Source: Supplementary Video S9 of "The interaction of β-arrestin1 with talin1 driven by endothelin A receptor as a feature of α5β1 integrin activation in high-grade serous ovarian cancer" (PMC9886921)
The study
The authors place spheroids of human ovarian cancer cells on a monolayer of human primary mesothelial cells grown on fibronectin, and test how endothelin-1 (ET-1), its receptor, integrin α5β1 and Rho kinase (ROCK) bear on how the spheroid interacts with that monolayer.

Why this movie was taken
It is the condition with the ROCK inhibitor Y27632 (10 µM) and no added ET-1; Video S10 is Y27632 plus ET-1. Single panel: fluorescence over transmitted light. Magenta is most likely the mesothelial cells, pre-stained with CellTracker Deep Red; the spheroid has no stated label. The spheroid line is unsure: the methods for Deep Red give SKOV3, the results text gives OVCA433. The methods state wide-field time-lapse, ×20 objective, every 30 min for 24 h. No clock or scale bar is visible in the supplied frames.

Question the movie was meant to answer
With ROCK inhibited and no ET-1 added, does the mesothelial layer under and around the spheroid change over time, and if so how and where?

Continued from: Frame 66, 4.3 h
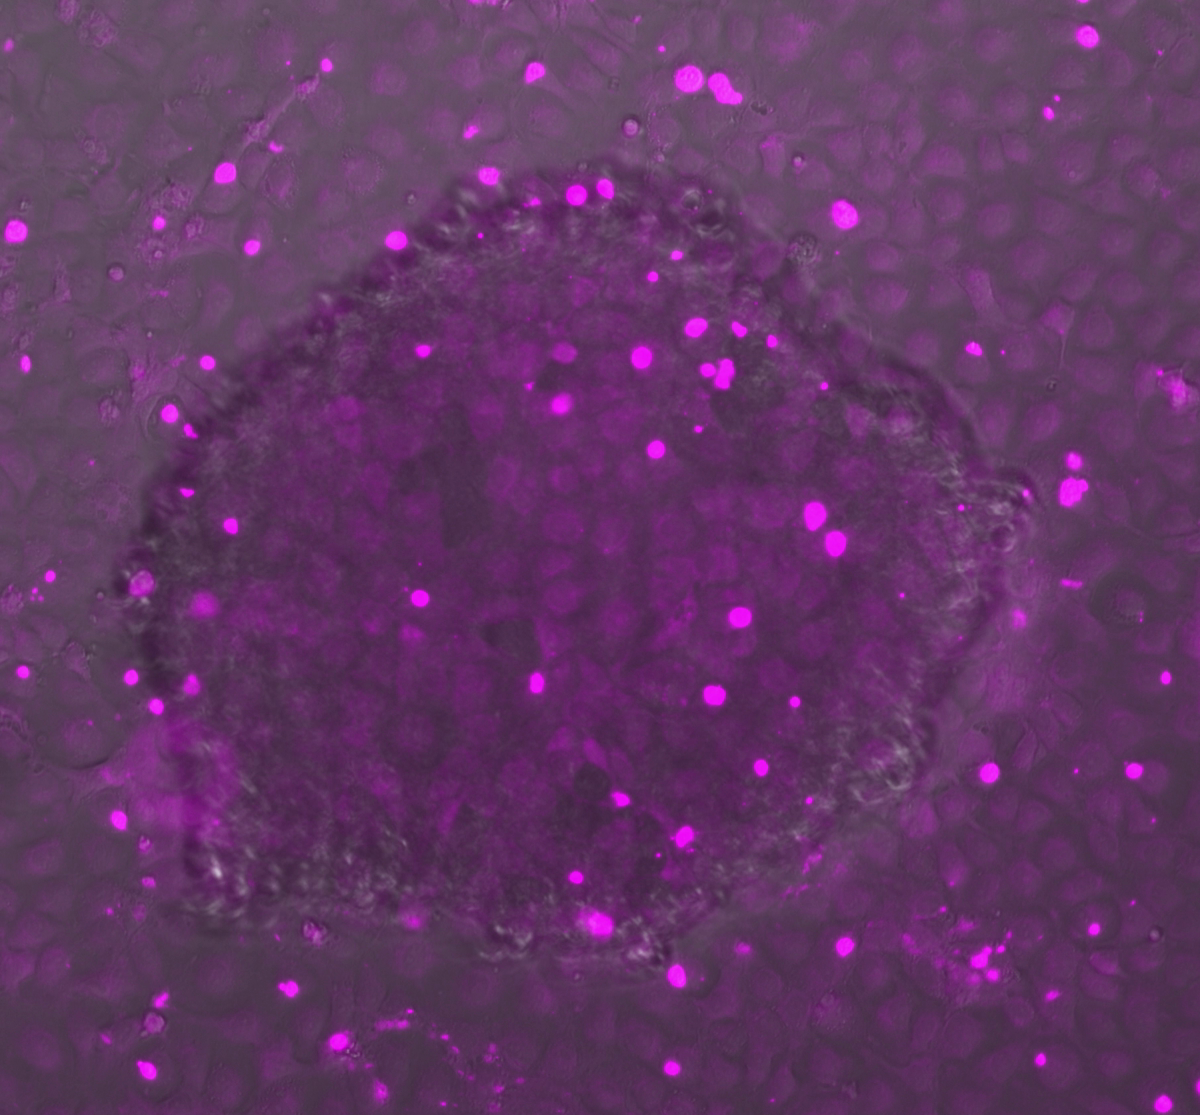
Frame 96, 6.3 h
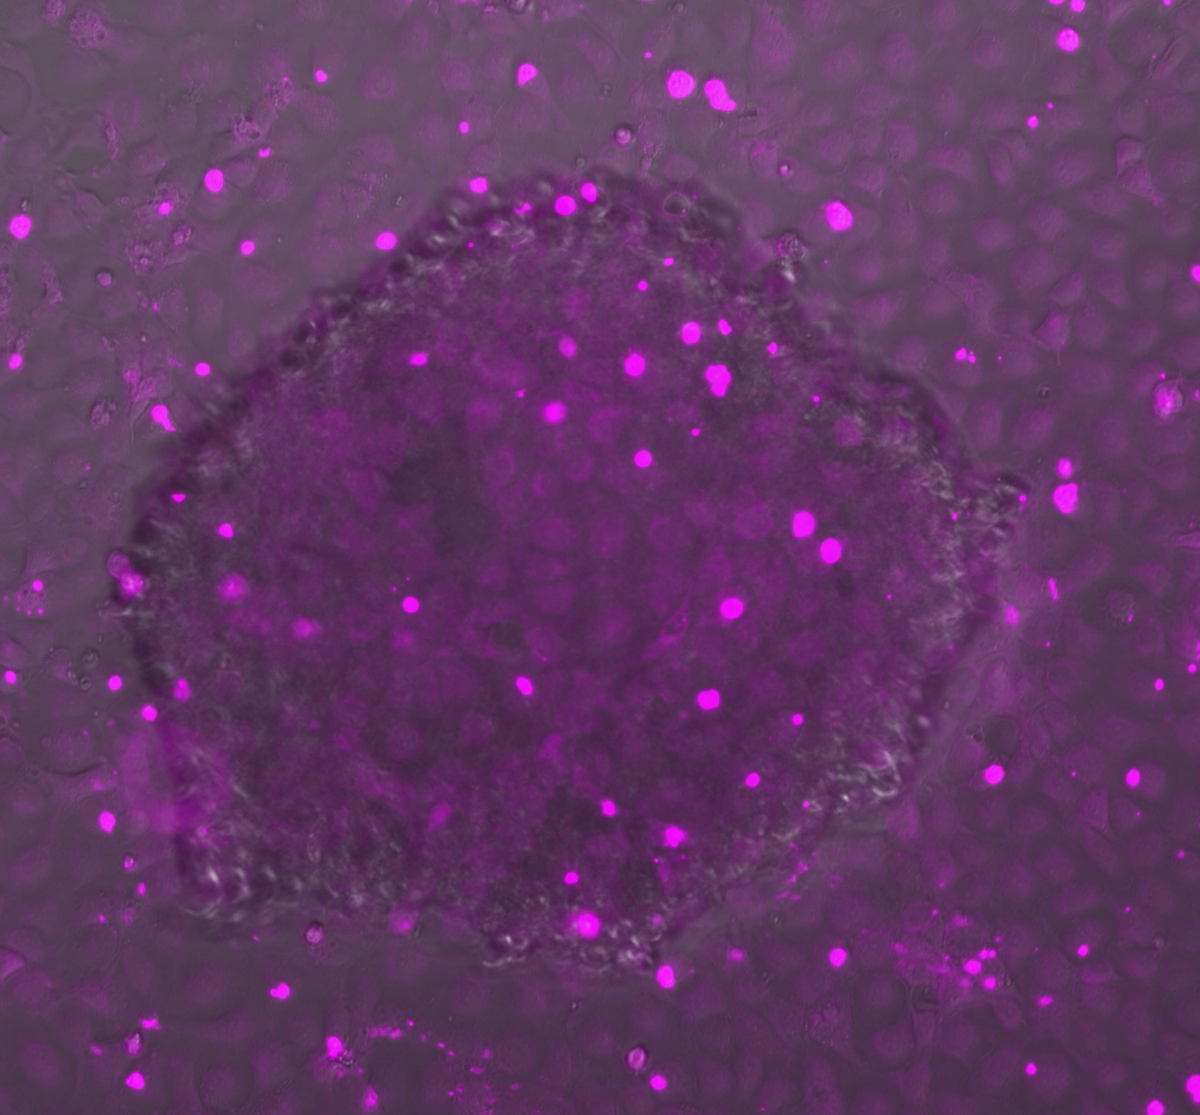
Beneath the spheroid, one mesothelial gap is widening while another closes. Left of centre, the gap grows by about half; the last labelled strands separating it from its satellite space disappear by about 5.5 h, leaving one sharply edged opening bordered by intact cells. This is the first clear local clearance of the layer. Near the lower rim, the dark spaces around the tapered cell merge into a larger, less regular one as that cell loses its taper.

The central gap instead narrows to a sliver as a neighbour spreads across it, though part remains at 6.3 h, and the space vacated by the first rounded cell fills by about 4.8 h. Mesothelial cells can therefore still reseal small gaps with ROCK inhibited, so a gap that keeps widening is probably being held or pulled open, or its neighbours cannot move in.

The first rounded cell stays compact without dividing, and the second draws into a smaller, brighter body. Near the spheroid's left rim, a labelled round cell moves inward by most of a cell's width relative to its neighbours, and another rounds up beside it at about 5.8 h. Individual cells bulge from the upper-right rim from about 5.0 h, but the spheroid does not spread.

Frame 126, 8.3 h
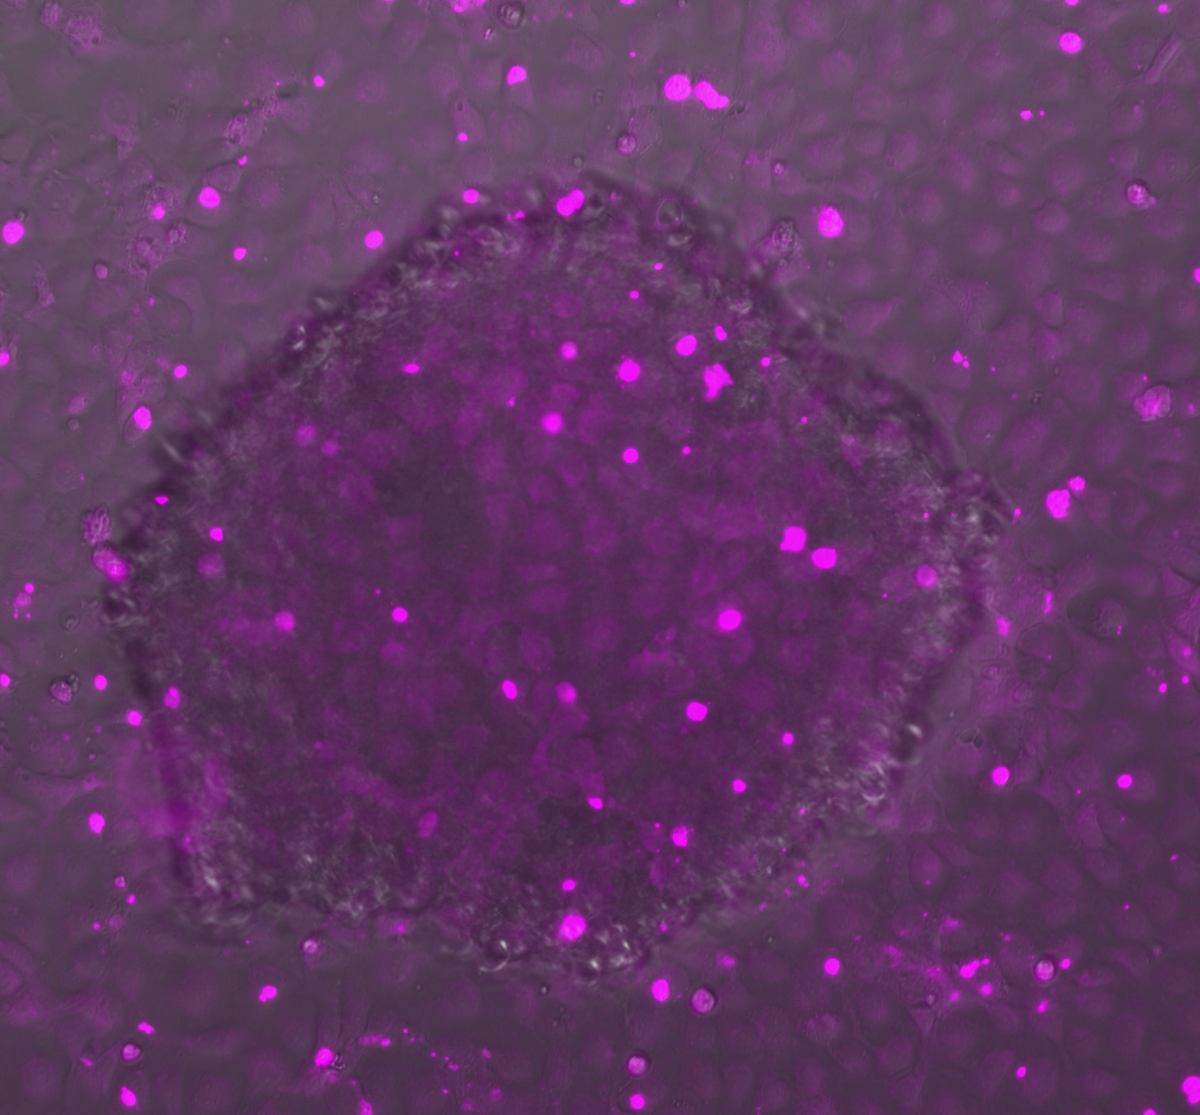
The mesothelial layer keeps its main opening left of centre, while the central gap shrinks to a thin slit by about 7.5 h as neighbours close over it. The left-central gap is sharply edged and does not grow over these two hours, so its widening is intermittent. The opening near the lower rim enlarges slowly, and right of centre a new dark space, smaller than a cell, widens beside the paired rounded bodies from about 7 h.

Mesothelial cells also keep rounding up singly on both sides of the spheroid's edge, which points to scattered loss of adhesion as well as any traction. Beneath the lower central spheroid, a dim oval cell appears at about 7.0 h and draws into a smaller, brighter body; near the right rim, another becomes distinct at about 7.3 h. In the open layer, similar cells round up below the spheroid and farther right. I see none of these divide, but mitotic rounding remains possible. Near the left rim, the inward-moving round cell dims abruptly at about 7.1 h and leaves a fainter, granular body, probably a dying cell losing its contents.

Cells bulging from the right rim partly draw back, and the spheroid still does not spread.

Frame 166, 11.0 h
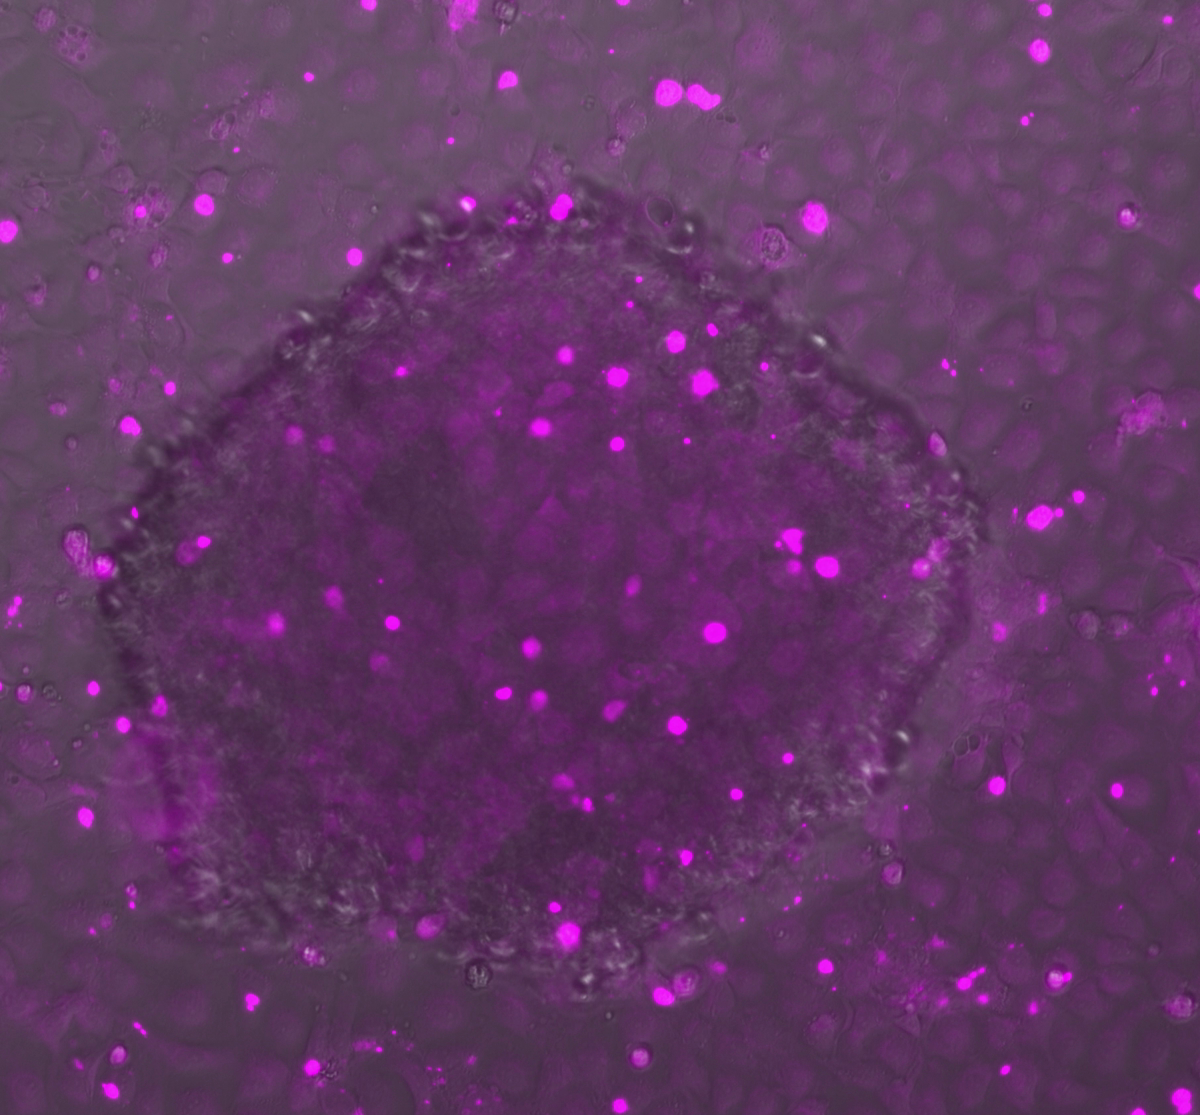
A second large opening is developing in the mesothelial layer, beneath the lower part of the spheroid. The dark spaces there coalesce, and by 11.0 h they form an irregular gap of several cells' area, with a band of intact labelled cells along its upper-left edge. The left-central gap also widens a little. Local clearance beneath the spheroid is therefore advancing slowly with ROCK inhibited.

Mesothelial cells also keep losing their spread shape one at a time. From about 9.2 to 10.1 h several dim ovals appear in the central and left footprint, and by 11.0 h some have drawn into smaller, brighter bodies. Beside one of these, below centre, a dark space opens by about 10.8 h, and its neighbour contains round, unlabelled compartments, either vacuoles or engulfed material. Of the older paired bodies right of centre, one sheds small fragments from about 8.8 h, next to a gap about half a cell in area, supporting death rather than division.

At the upper-right rim, a labelled, tapered cell emerges at about 10.1 h and then shrinks into a compact oval. In the open layer to the right, one rounded cell is replaced by two adjacent bodies by about 10.5 h; division or fragmentation could explain this. The spheroid does not spread.

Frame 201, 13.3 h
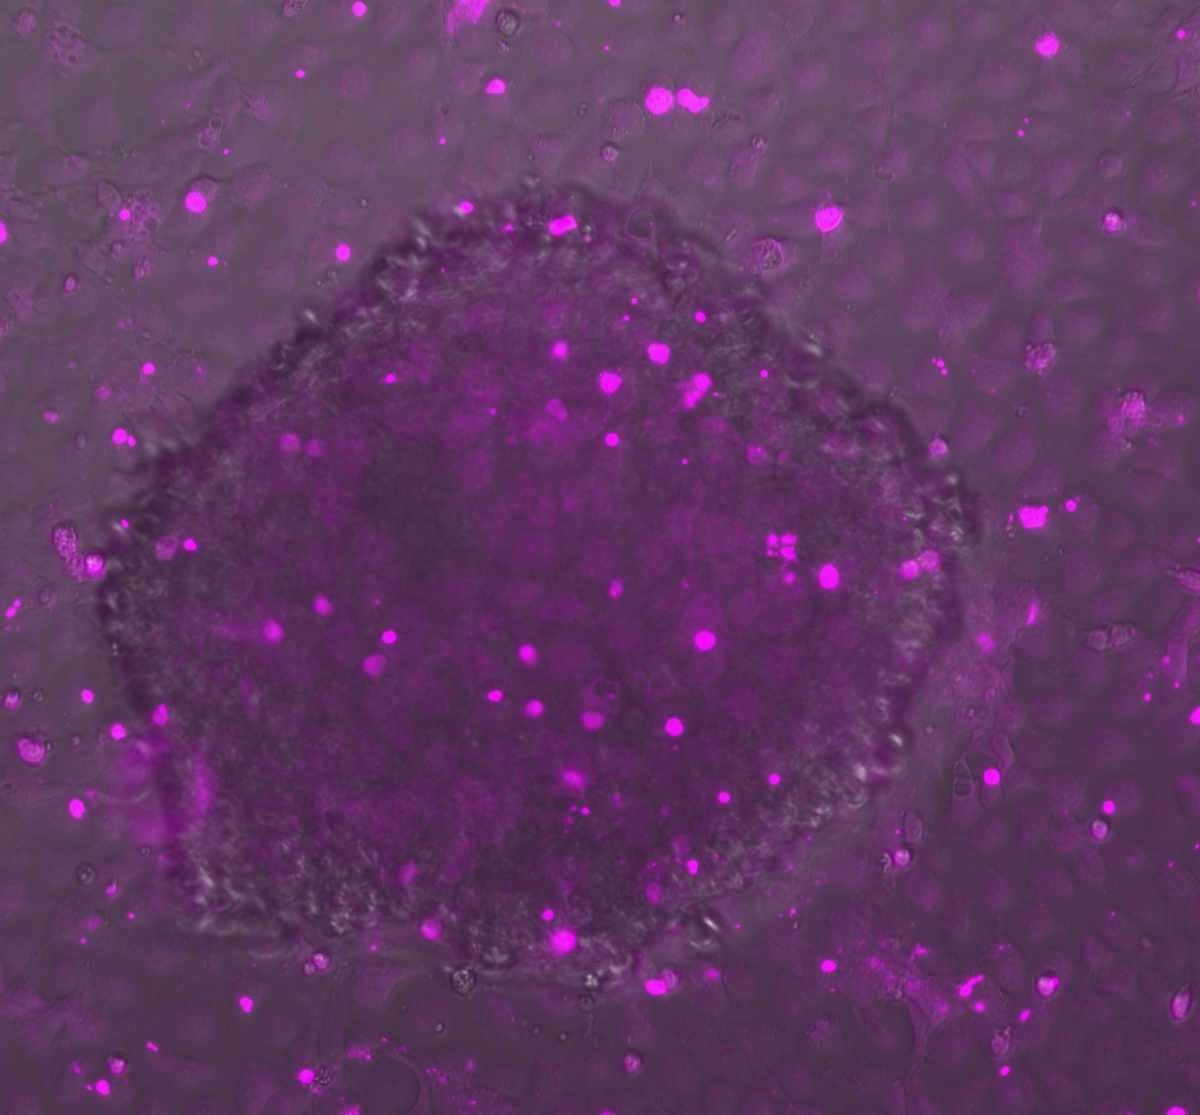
The openings beneath the spheroid are enlarging at several places. The left-central gap grows by about a third, the lower one spreads around an island of remaining cells, and the one inside the upper-right rim extends toward that rim from about 12 h. Cells along the left-central gap stay labelled and spread as its edge retreats, so it is widening at least partly by movement of living cells rather than only by death at its edge.

In the upper central footprint, a cell beside an older rounded body draws up from about 11.1 h, so two bodies lie side by side by 11.8 h. They were separate cells, not daughters. The older one dims from about 12.5 h and becomes a broad, faint patch, either re-spreading or losing dye as it dies; the younger becomes two-lobed by about 12.8 h and stays compact, which could be division or early fragmentation.

The paired bodies right of centre support death more firmly: one is lobed at 11.0 h and a cluster of small fragments by about 12.1 h, most likely apoptotic, and a small gap persists beside it. In other cells ROCK drives apoptotic blebbing, and its inhibitors block it (PMC8087448), so either inhibition is incomplete or fragmentation proceeds by another route. The spheroid's rim does not advance.

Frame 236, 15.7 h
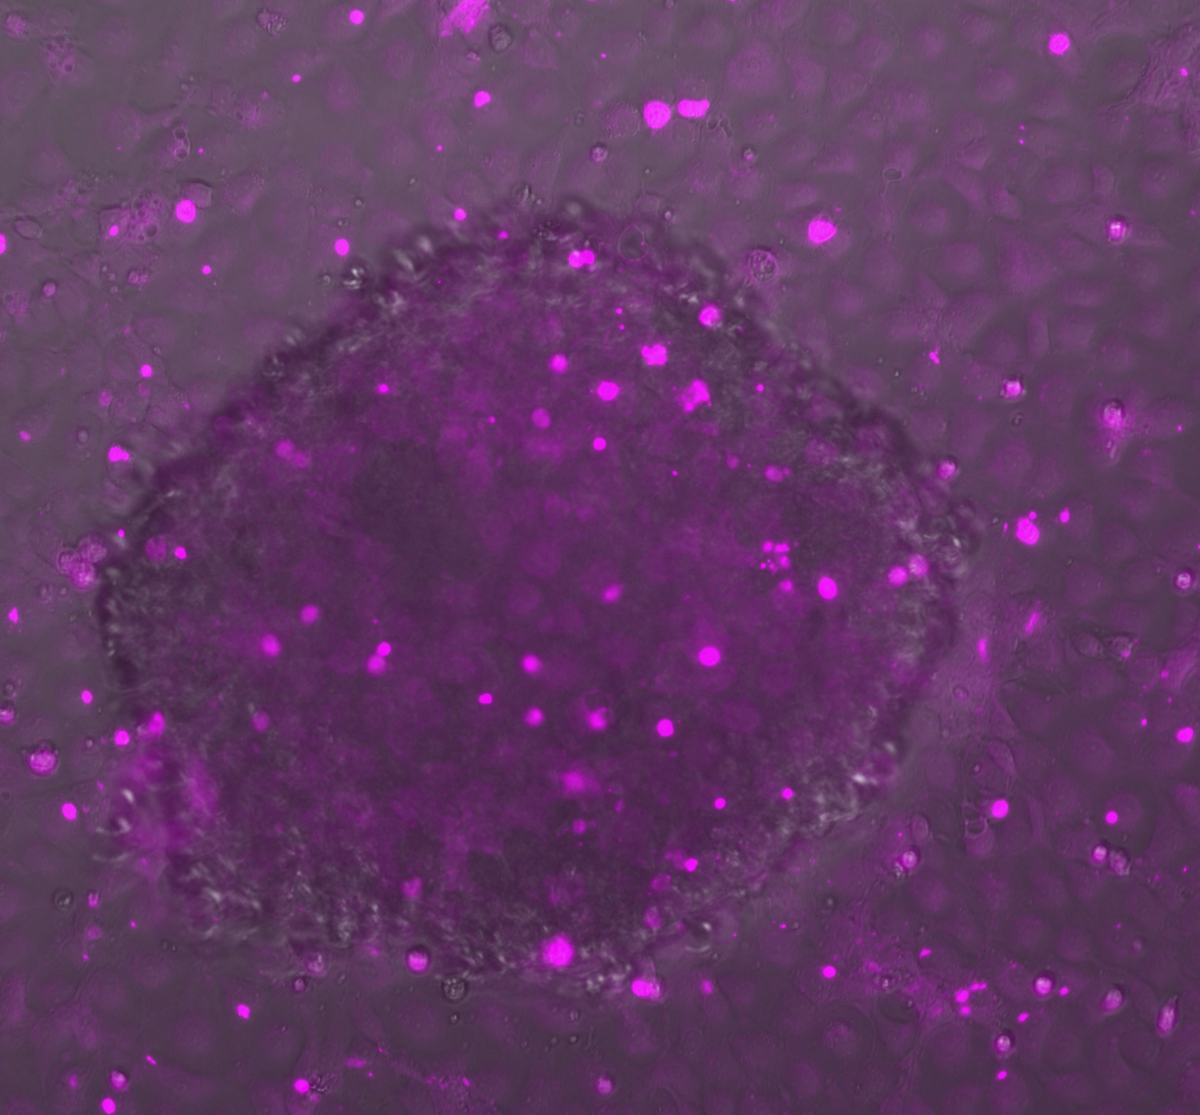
Local clearance continues beneath the spheroid, and one cell rounds up at the border of an existing gap. Just inside the upper-right rim, a dim cell beside a small, intensely labelled fragment draws into a compact, bright body by about 15.1 h, and dye-free space surrounds much of it. It is probably a mesothelial cell losing its hold, perhaps after engulfing the fragment, though one may simply lie above the other. Its contraction adds to the opening there. The left-central gap widens by roughly a seventh and the lower one by a similar amount, both keeping clear edges.

Beyond the right rim, a granular cell also compacts from about 14.9 h, so rounding is not confined to spheroid contact; there, however, no comparable hole forms. That contrast suggests that the spheroid, or the shelter beneath it, keeps gaps from resealing.

The fragmented cell right of centre stays a tight cluster, so its remains are not being cleared quickly. In the upper central footprint, the two-lobed cell stays compact beside the faint, broad patch, so division remains unproven. At the lower-left rim, a few loose cells bulge outward, but the spheroid does not spread.

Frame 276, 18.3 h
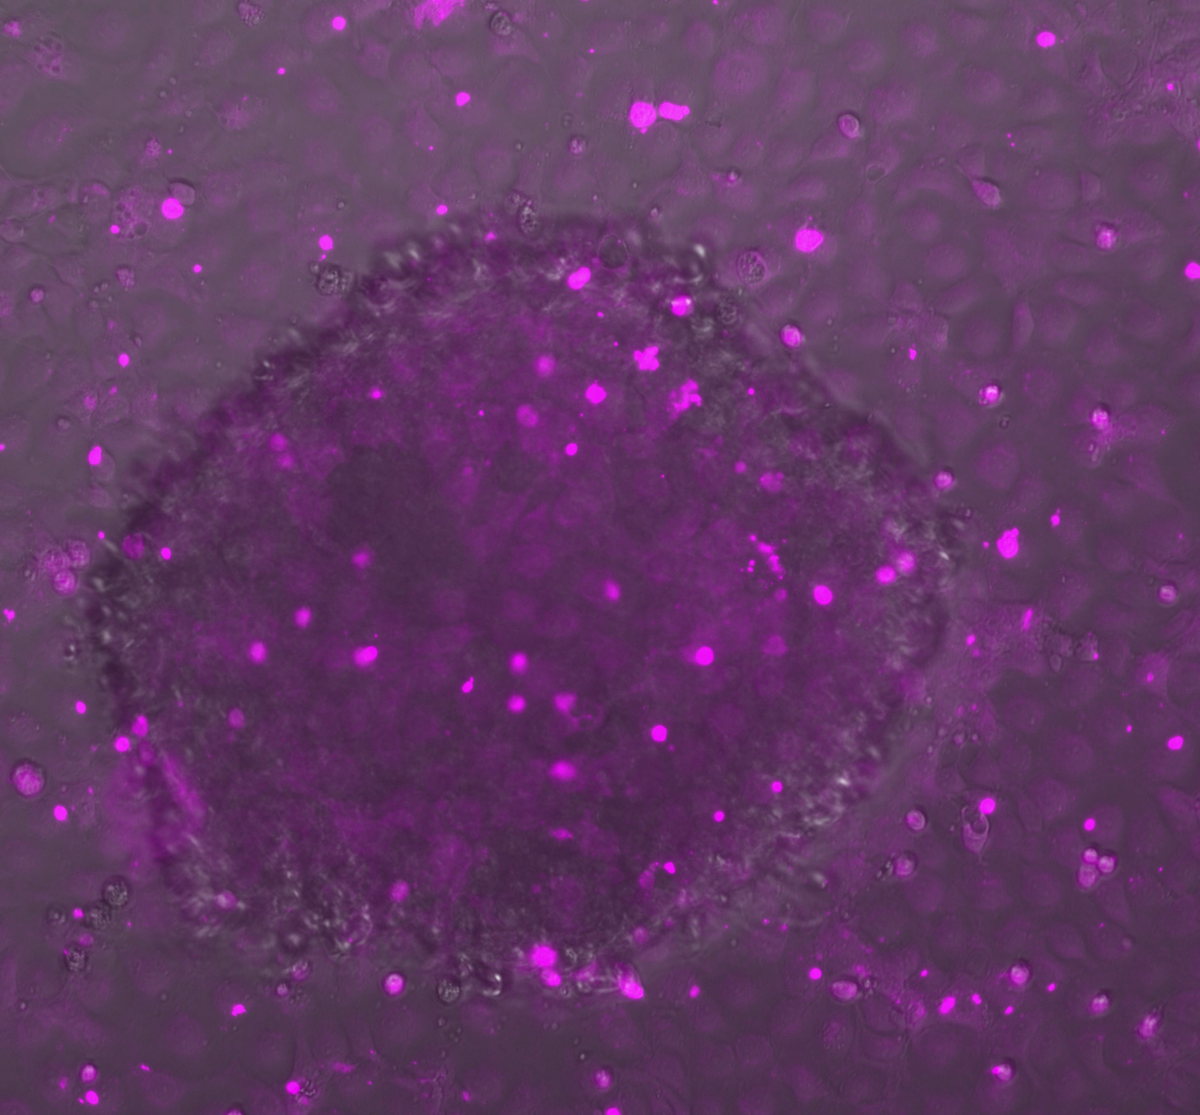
The spheroid is losing cells at its edge, and beneath it the mesothelial gaps keep widening slowly. The loose cells bulging from its lower-left rim are still attached at 16.5 h; by 17.0 h they are gone and unlabelled, granular cells lie just beyond that edge. They are probably shed tumour cells with weak grip, rather than cells crawling outward, because the change is abrupt. Labelled material remains where they sat, partly as a narrow streak along the rim, so no cell-free margin is exposed there.

The left-central gap enlarges by about a tenth. On its lower-left margin a compact, bright body becomes distinct by about 17.5 h, probably an edge cell that has rounded up and let go, so death or detachment may add to the retreat of its neighbours. The lower gap also persists, crossed by fine labelled debris.

Also by 17.0 h, a labelled oval cell appears outside the upper-right rim, then compacts. It may have drifted in or rounded up in place. The fragment cluster right of centre loosens into a row, perhaps drawn along by moving neighbours. A bright cell at the lower rim splits into unequal parts from about 16.1 h, favouring fragmentation over division.

